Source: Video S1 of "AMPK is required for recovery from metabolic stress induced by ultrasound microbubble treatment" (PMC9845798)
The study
The authors expose cultured triple negative breast cancer cells to ultrasound-stimulated microbubbles (USMB), which open pores in the plasma membrane, and test what the energy-sensing kinase AMPK does in the cells afterwards.

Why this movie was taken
It follows cell death and growth in MDA-shAMPK cells, an MDA-MB-231 line in which doxycycline (3 µM, 48 h beforehand) switches on an shRNA against AMPK α1/2. Frames overlay phase contrast (grey) with CellTox Green (green), a dye that marks dead cells; it was added 5 min after USMB, and cells killed at once had been washed away. Four conditions play one after another, not side by side: basal (no USMB, no doxycycline), doxycycline only, USMB only, USMB plus doxycycline. So abrupt scene changes are changes of condition. The first frame should be basal and the last USMB plus doxycycline; neither shows a printed label. Incucyte, 10× magnification; analysis covers 24 h after USMB, but the frame interval and the exact span of each clip are not stated. No clock or scale bar is visible in these two frames.

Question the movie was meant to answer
How do cell death and cell growth over time compare among the four conditions, with and without USMB and with and without AMPK silencing?

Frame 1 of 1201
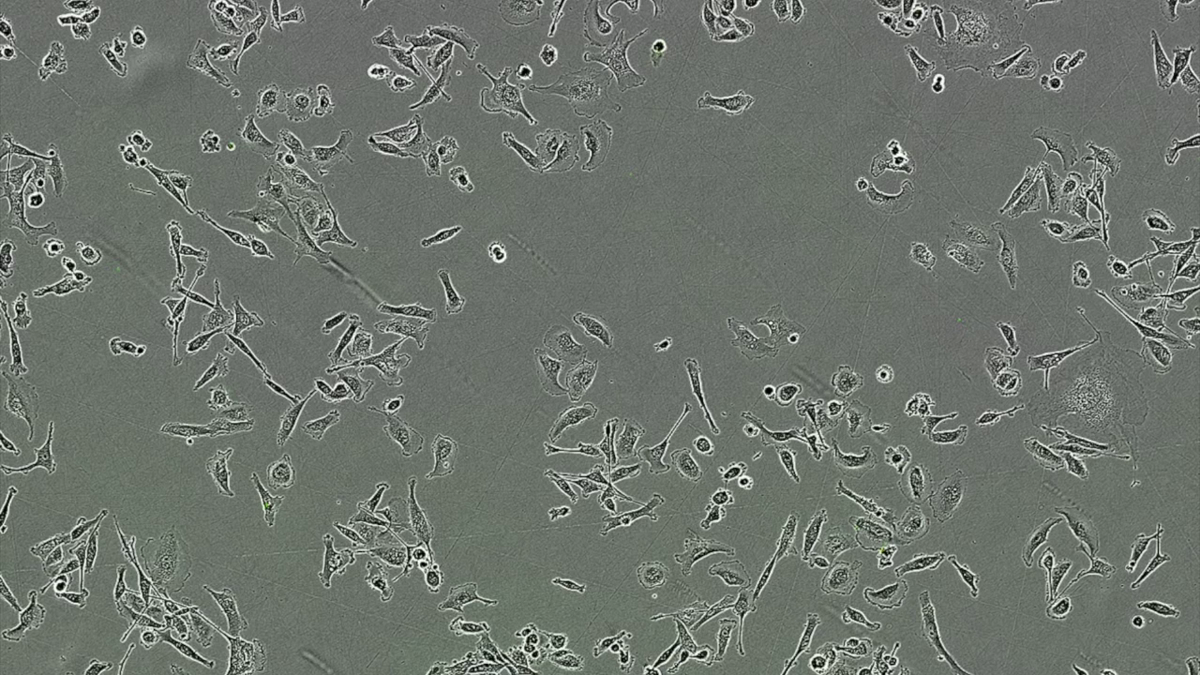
These are MDA-MB-231-derived breast cancer cells, mesenchymal in character, which crawl individually or in loose groups and normally divide about once a day or slightly slower. Their plasma membrane keeps ions and metabolites in and CellTox Green out; once a cell dies and that barrier fails, the dye reaches its DNA and the nucleus fluoresces. Microbubbles driven by ultrasound breach the barrier mechanically. In other systems, such pores admit calcium and leak ATP, and resealing and restoring ion gradients cost energy. AMPK senses a falling ATP supply and shifts metabolism from growth toward ATP production, so silencing it asks whether wounded cells need that response to survive and resume growing.

This first scene should be the basal reference, with neither insult. The cells are adherent and well below confluence, with ample room to proliferate. Many are spindle-shaped, while others spread thin, ruffled lamellae or bend into crescents, shapes typical of migrating cells. At least two exceptionally large, flat cells, one at the top edge and one lower down on the same side, are probably polyploid. Scattered rounded, refractile cells could be in mitosis, weakly attached or dying; a still image cannot separate these. CellTox marks only a few small specks, some perhaps debris, so nearly all membranes are intact and death is low at the start.

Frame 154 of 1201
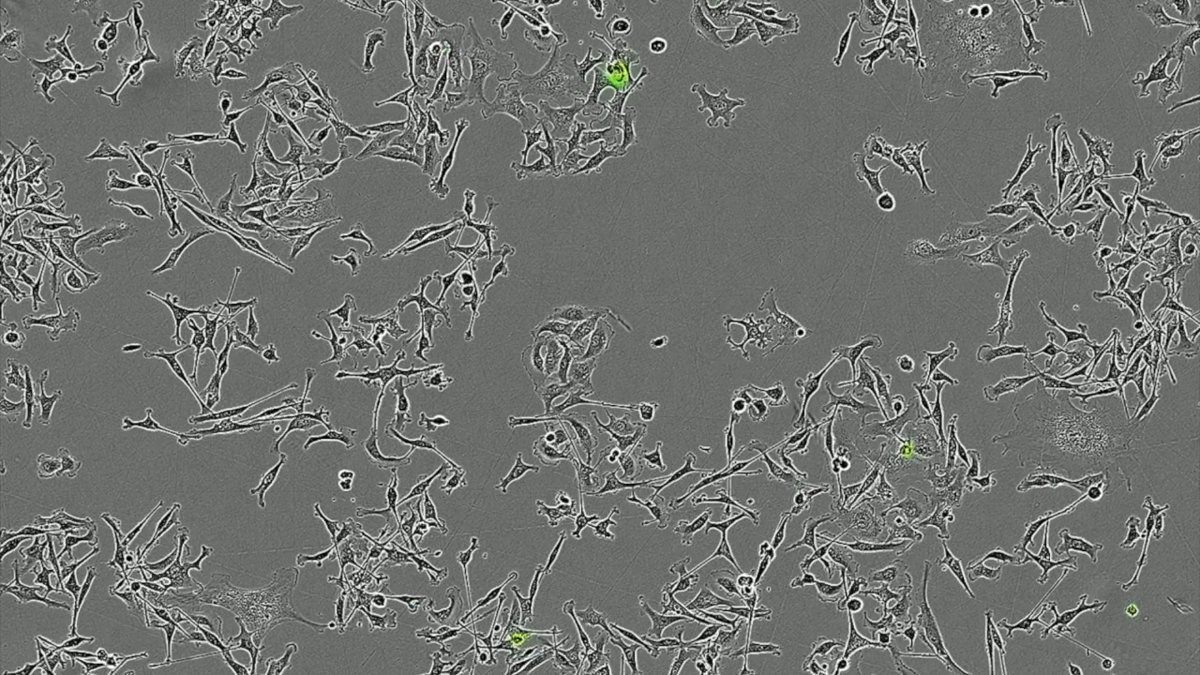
The basal population is proliferating with little death, and the same field, with its undivided giant cells, is labelled BASAL, confirming the condition. Cells cover nearly 1.4 times the area they did at the start, and loose groups have thickened into networks. Rounded, refractile cells, often in pairs, come and go while most stay CellTox-negative, so many were probably in mitosis rather than dying. Growth seems mainly local: daughters crowd near existing groups and the central gap stays nearly empty, so despite constant shuffling these cells have not dispersed evenly.

The cells have also shifted from compact or crescent forms to elongated, multipolar ones with long processes, probably as they re-spread after washing and handling.

CellTox now marks about four or five spots. The two largest were present midway and persist, as expected for dye bound to DNA exposed by membrane failure; the others are later. The brightest appears abruptly near the top as an already stained, rounded body with no obvious unstained precursor there just before, so it may have settled from the medium onto living neighbours rather than died in place. This is the background rate for judging the other conditions, and it may include such arrivals.

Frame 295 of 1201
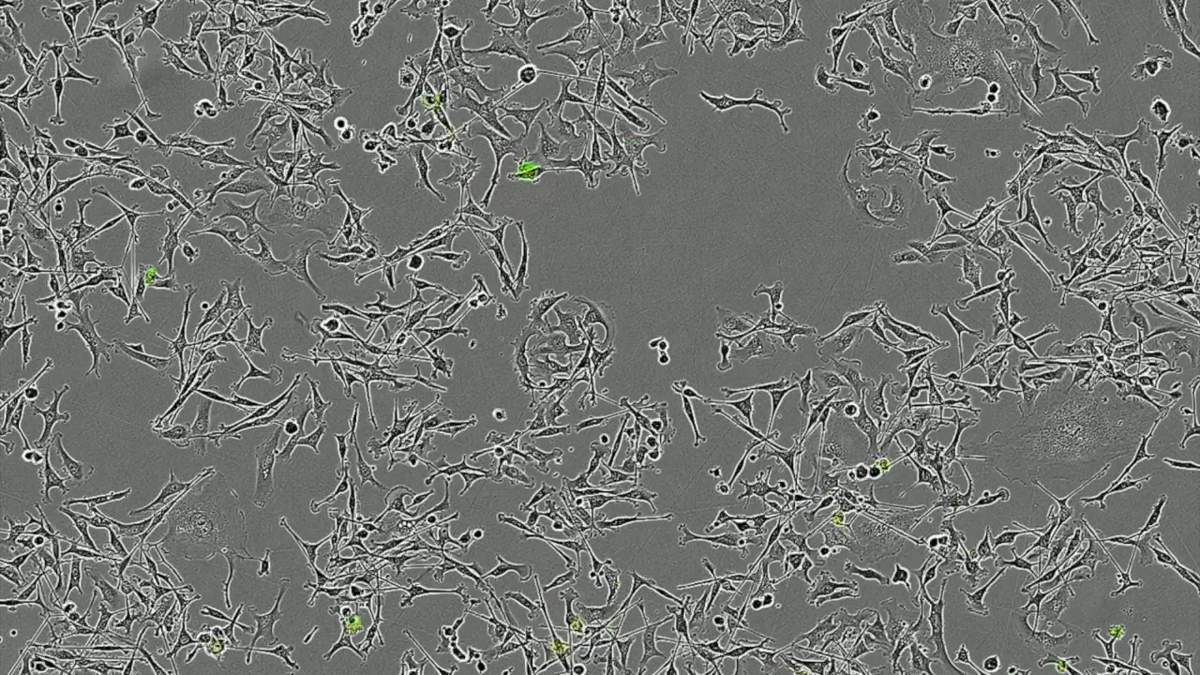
The basal population keeps proliferating faster than it loses cells. The networks thicken into nearly continuous mats, even though CellTox-positive sites rise from four or five to roughly ten or a few more. Because living cells also become much more numerous, the dead remain a small minority. Clusters of rounded, refractile cells appear and are replaced by spread, CellTox-negative cells, as expected of mitotic rounding and re-spreading.

New deaths are scattered and gradual, suggesting ordinary turnover, perhaps with some failed divisions or local crowding. Near the upper group, CellTox appears among rounded, fragmented-looking cells. The brightest corpse persists but shifts toward the gap over this interval, probably dragged by crawling neighbours. CellTox sites therefore cannot be assumed to mark where cells died.

Cells extend processes into the gap's edges, but its centre stays open, so local crowding still dominates over dispersal. The giant flat cells stay undivided here, and small rounded cells rest on the upper one without stain.

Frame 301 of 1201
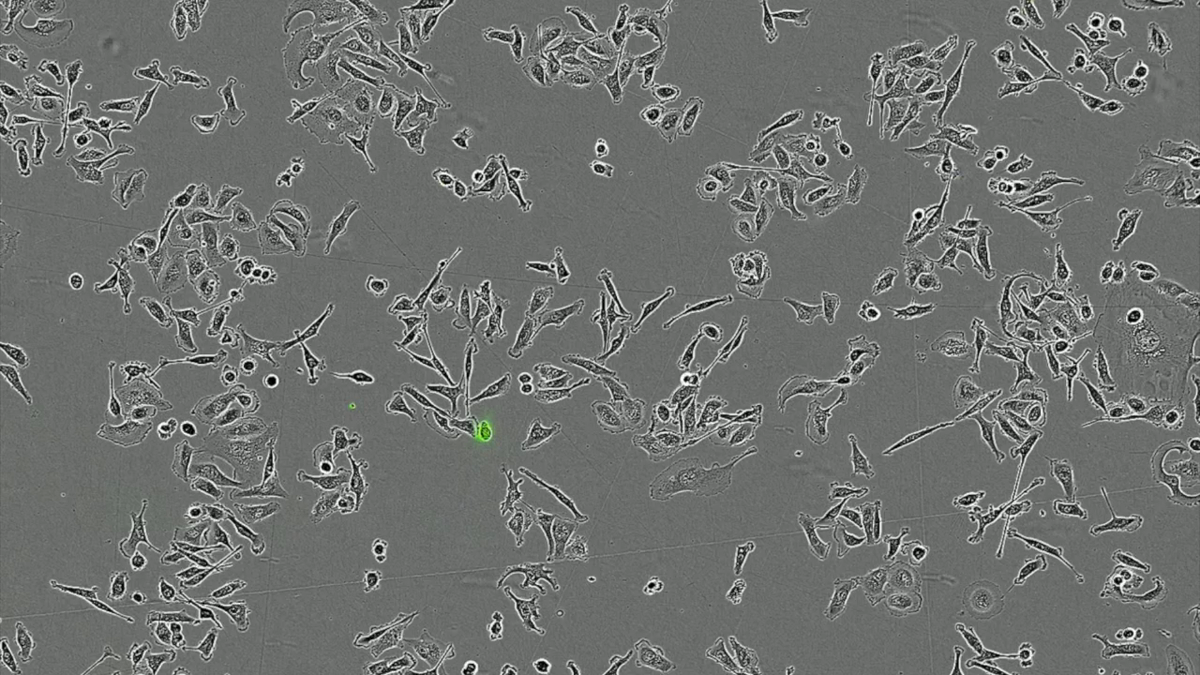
The population is now a different one, so the sudden drop in cell number and in CellTox-positive sites is not death or recovery. By the stated order these should be unwounded cells given doxycycline only, near the start of their recording, though no label is visible yet.

If the shRNA has worked, these cells have had about 48 h to lose AMPK, yet they remain attached, well spread and almost all CellTox-negative. One dead cell sits at the edge of a group, and a tiny isolated speck is probably debris. In other well-fed cells AMPK activity is usually low, so its loss is often tolerated without an energy crisis. Knockdown itself is not visible, and loosely attached dead cells could have been washed away.

Compact, ruffled, crescent and spindle shapes, with a giant flat cell, resemble the basal start. This fits the earlier idea that compact shapes follow handling, rather than reflecting AMPK loss. Growth here cannot yet be judged.

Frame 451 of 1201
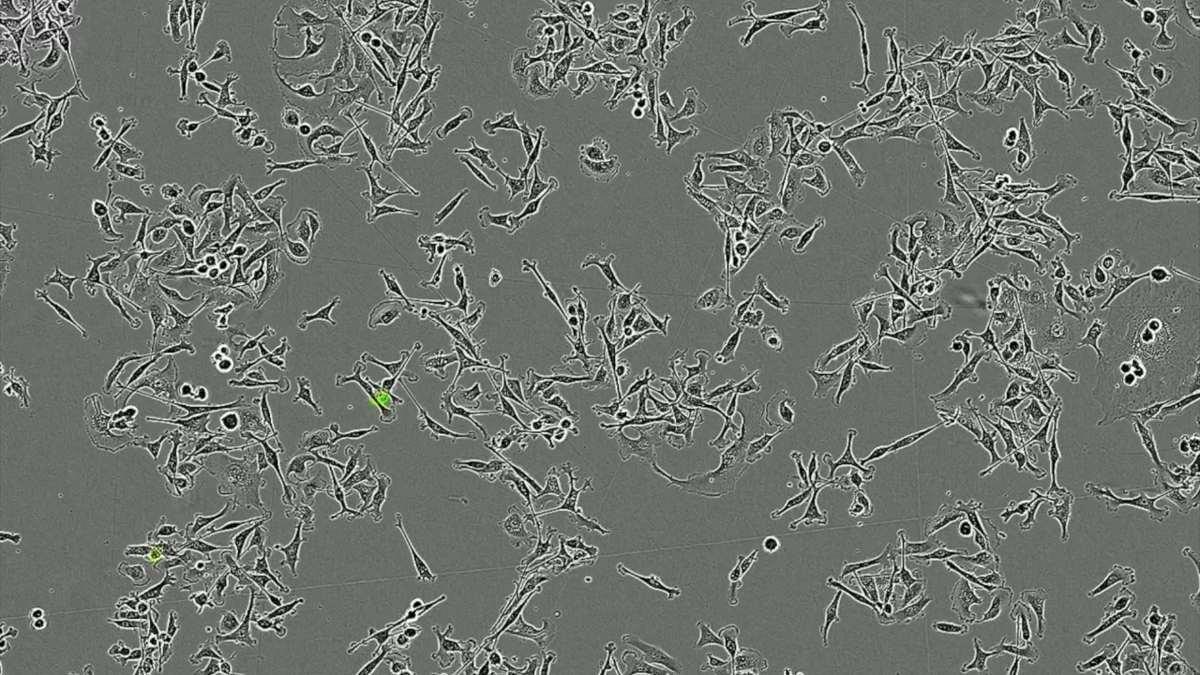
Unwounded cells given doxycycline keep proliferating with very little death. The DOX ONLY label now confirms the condition. Loose groups thicken into networks while rounded cells, pairs and clusters come and go and stay CellTox-negative, consistent with ongoing mitosis. On the giant flat cell near one edge, a single rounded cell is followed by pairs and then a clump, and one newly rounded cell there becomes a pair. Most of these stay round instead of re-spreading, so they apparently divide but grip poorly, perhaps because another cell's upper surface offers little matrix.

If knockdown worked, AMPK is therefore dispensable here, probably because nutrients keep ATP demand covered. Doxycycline can also impair mitochondrial translation in other cells, but no gross toxicity appears. Covered area rises about 1.3-fold, close to basal's rise of nearly 1.4-fold at the same point.

CellTox adds only one clear new site, late, at the edge of a group, making two against four or five midway through basal, too few to suggest protection. The original corpse travels among living cells that cluster around it, while a CellTox speck on bare substrate stays put for most of the interval. This supports dragging by neighbours over stage drift. Cells again become elongated and multipolar, as in basal, so AMPK loss is not needed to explain that change.

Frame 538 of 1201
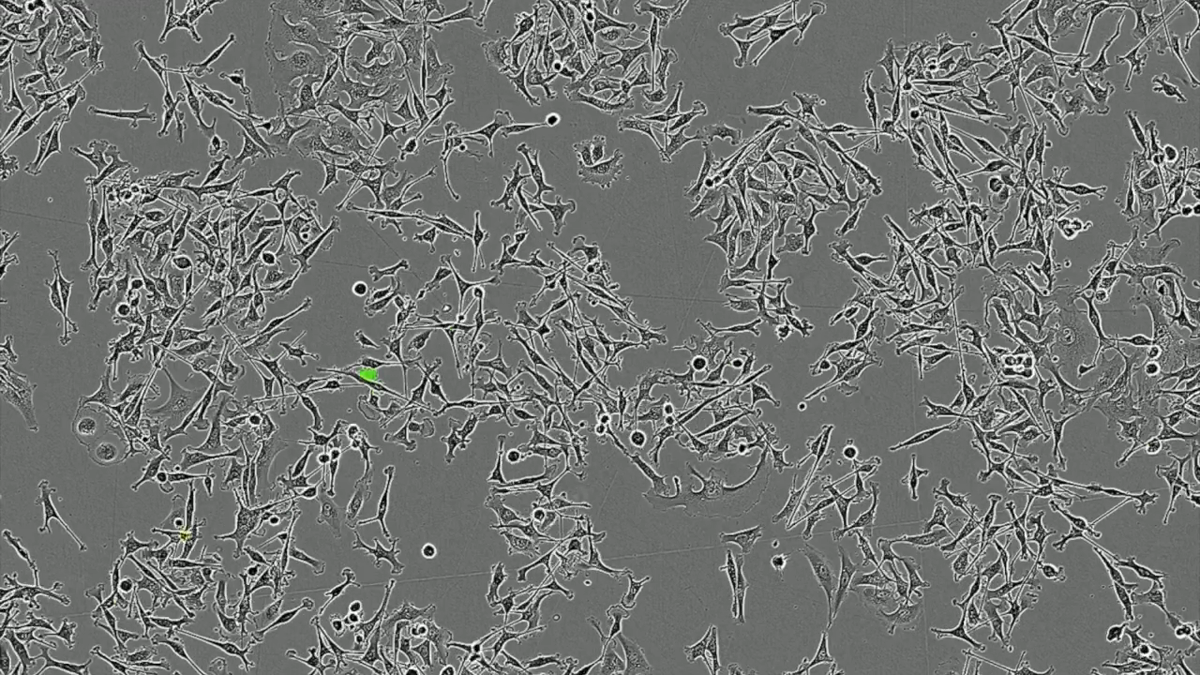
The doxycycline-only population keeps expanding, so the conditions meant to remove AMPK are still compatible with repeated division. In the dense group left of the brighter corpse, clustered rounded cells are later replaced by crowded, spread, CellTox-negative cells. That supports mitotic rounding and re-spreading over death. In other cells, AMPK restrains mTORC1-driven growth when energy is short; well-fed cells like these probably have little need of that brake. Daughters and migrants also bridge neighbouring groups, although wide gaps persist.

Death remains rare. The two established corpses persist, the lower one fainter by the end, perhaps through DNA degradation or focus; this is not recovery. A weak third site appears at the right edge and is gone from view by the end, possibly carried out of the field. Basal death rose later in its clip, but this clip is not yet at the same point, and one field cannot show that AMPK loss protects.

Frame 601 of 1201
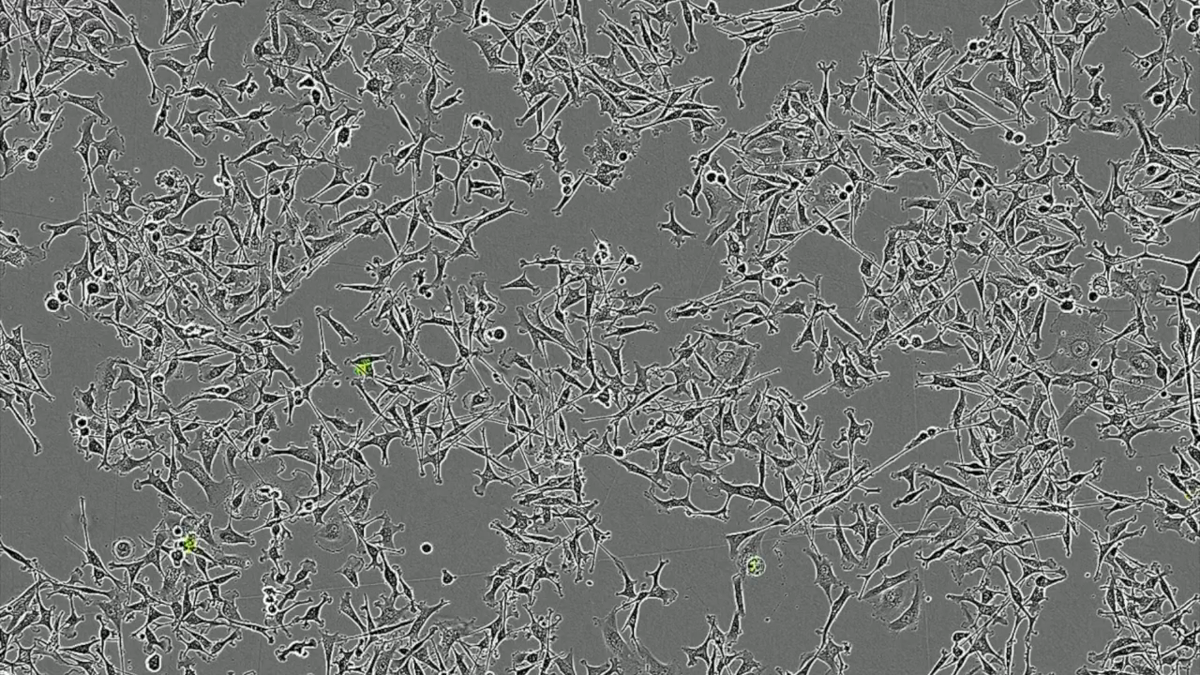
By the end of its clip, the doxycycline-only population is still expanding with rare death, so if the knockdown worked, unwounded cells show no obvious need for AMPK here. In the lower gap, one of two spindle-shaped cells rounds up, becomes a pair and yields two elongated daughters lying end to end, a complete division.

Right beside it another cell dies. Already shrunken and spiky, it throws out long, whip-like threads that break into beads, then swells into a smooth sphere, and only then takes up CellTox. That order fits apoptosis followed by secondary membrane failure; monocytes undergoing apoptosis shed similar beads-on-a-string protrusions (PMC4490561), although caspase activity is not reported here. The neighbour divides normally, so the death is isolated. The weak right-edge site is back, so it was only temporarily out of view or too dim.

The brighter corpse's DNA signal changes from a patch to a ring around a rounded cell, then to a ragged patch. Dead material is probably clinging to a living neighbour, or being engulfed by it.

About four sites remain against ten or more late in basal, a difference that needs replicate fields.

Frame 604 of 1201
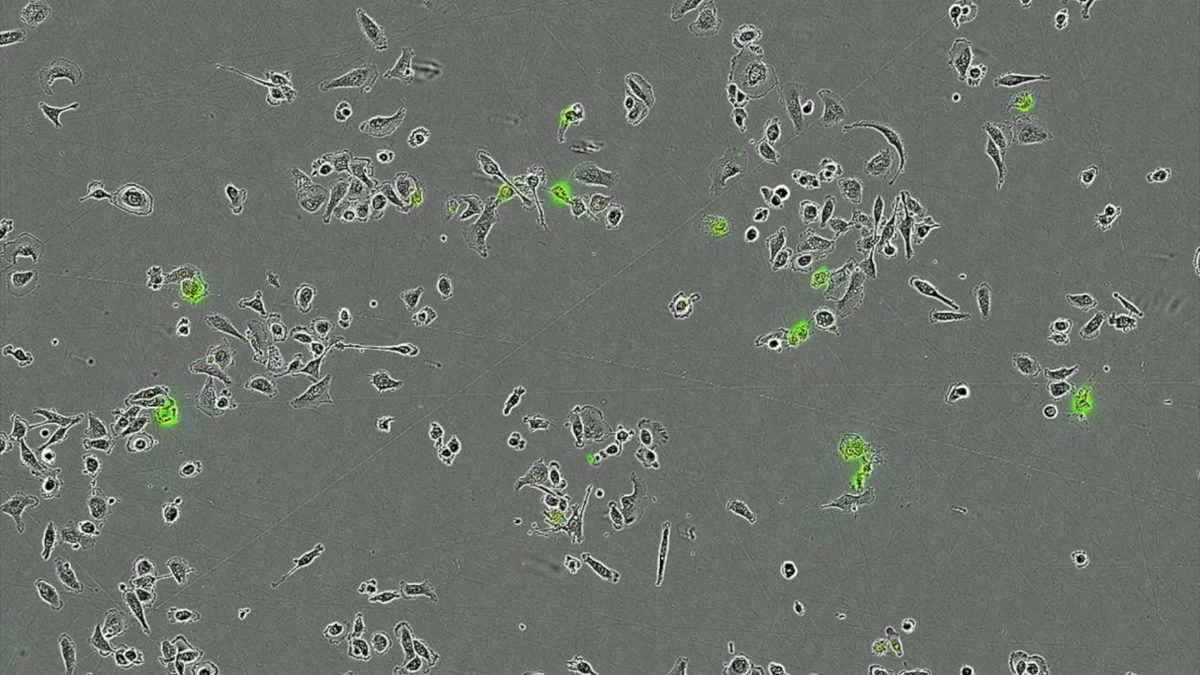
The population has changed again. By the stated order these are cells wounded by USMB without doxycycline, so AMPK should still be available, though no label is visible yet. The sudden thinning of the culture is therefore not death during the doxycycline clip.

CellTox already marks nearly twenty sites, against one to a few at the start of the unwounded conditions, even though the cells are sparse: about one site for every nine cell bodies. Since instantly killed cells were washed away, these are probably cells that stayed attached but failed to reseal. Several have a stained nucleus in a flattened, granular body with a faint edge, which fits lysis after membrane rupture better than slow apoptotic shrinkage. Dye entering a pore that later reseals could also stain a survivor, so their fate needs following.

Most attached cells exclude the dye, often right beside stained ones, so wounding was probably uneven or repair mostly succeeded. Many are rounded or compact, but the earlier conditions also began with compact cells, so shape alone does not show injury.

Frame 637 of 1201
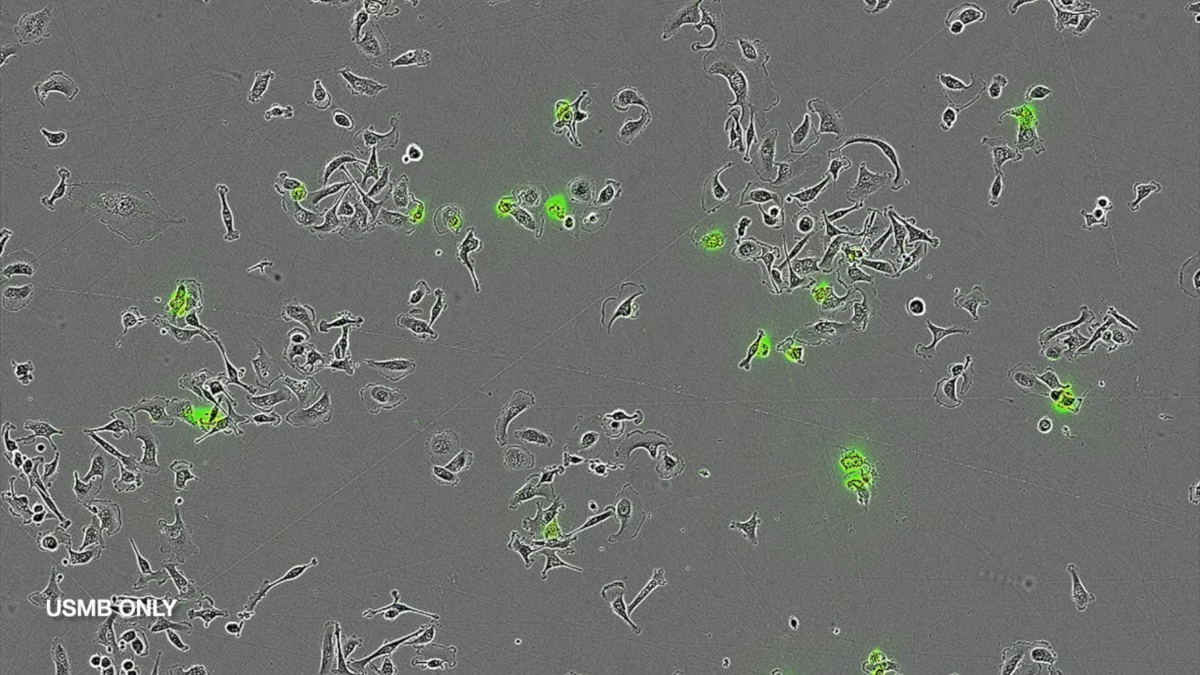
The cells that survived USMB re-spread and crawl, so most apparently have intact membranes and enough ATP to run their actin machinery. The label confirms USMB only. Many rounded or compact CellTox-negative cells flatten or become multipolar, including a large cell at the upper left that spreads into a broad sheet. In HL-60 cells, resealing after microbubble wounding typically takes under a minute (PMC7933147), so this is probably recovery after repair, or simple re-spreading of cells never perforated. AMPK may help restore ATP, but its activity is not visible, and unwounded cells re-spread similarly.

Most CellTox sites were present at the start and persist, which supports early lysis as the main source of death. A few are new, including one at the left edge of the upper left group. A faint pair at the lower edge brightens, but corpses that were obviously dead from the start also roughly double in brightness, so dye is probably still loading onto exposed DNA; brightening alone does not mean new death. One stained patch separates into two as living cells move around it, so more sites need not mean more deaths. Net growth is not yet evident.

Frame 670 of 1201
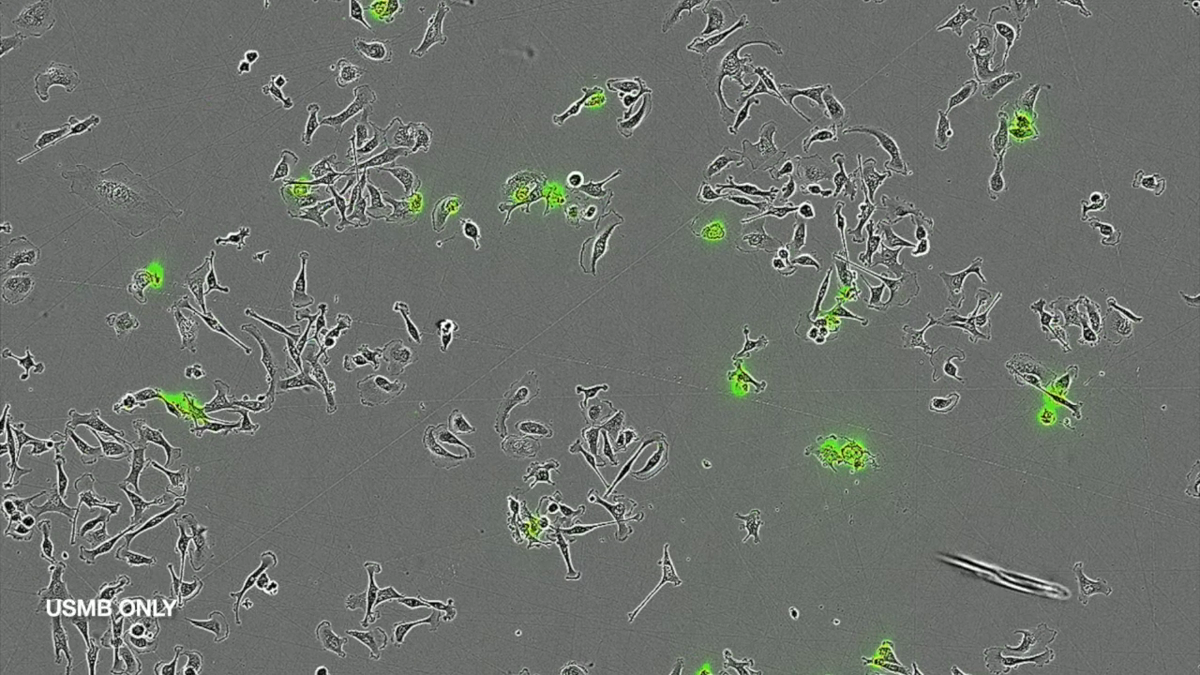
The population exposed to USMB is recovering and its cells are already dividing. Near the upper right group, a rounded CellTox-negative cell becomes a tight pair early in the interval, and spread cells take its place, which is mitosis, cytokinesis and re-adhesion. This cell had enough ion balance and ATP to build a spindle, whether it repaired a pore or escaped perforation; AMPK's contribution cannot be seen. Elsewhere compact cells become elongated or multipolar and several groups fill in, especially at the lower left and lower centre, through re-spreading, immigration and probably further divisions.

Death adds little to the early toll. Beside the stained cluster at the right, a round, previously unlabelled body becomes CellTox-positive abruptly, within one image of the series, and stays so, fitting delayed membrane failure in a cell that had never re-spread. The site at the top edge may simply have entered the field.

Two stained patches below the upper right group merge as living cells crawl over them, so fewer sites need not mean recovery. A stained flat cell nearby stays put throughout, behaving like an anchored corpse rather than a resealed survivor.

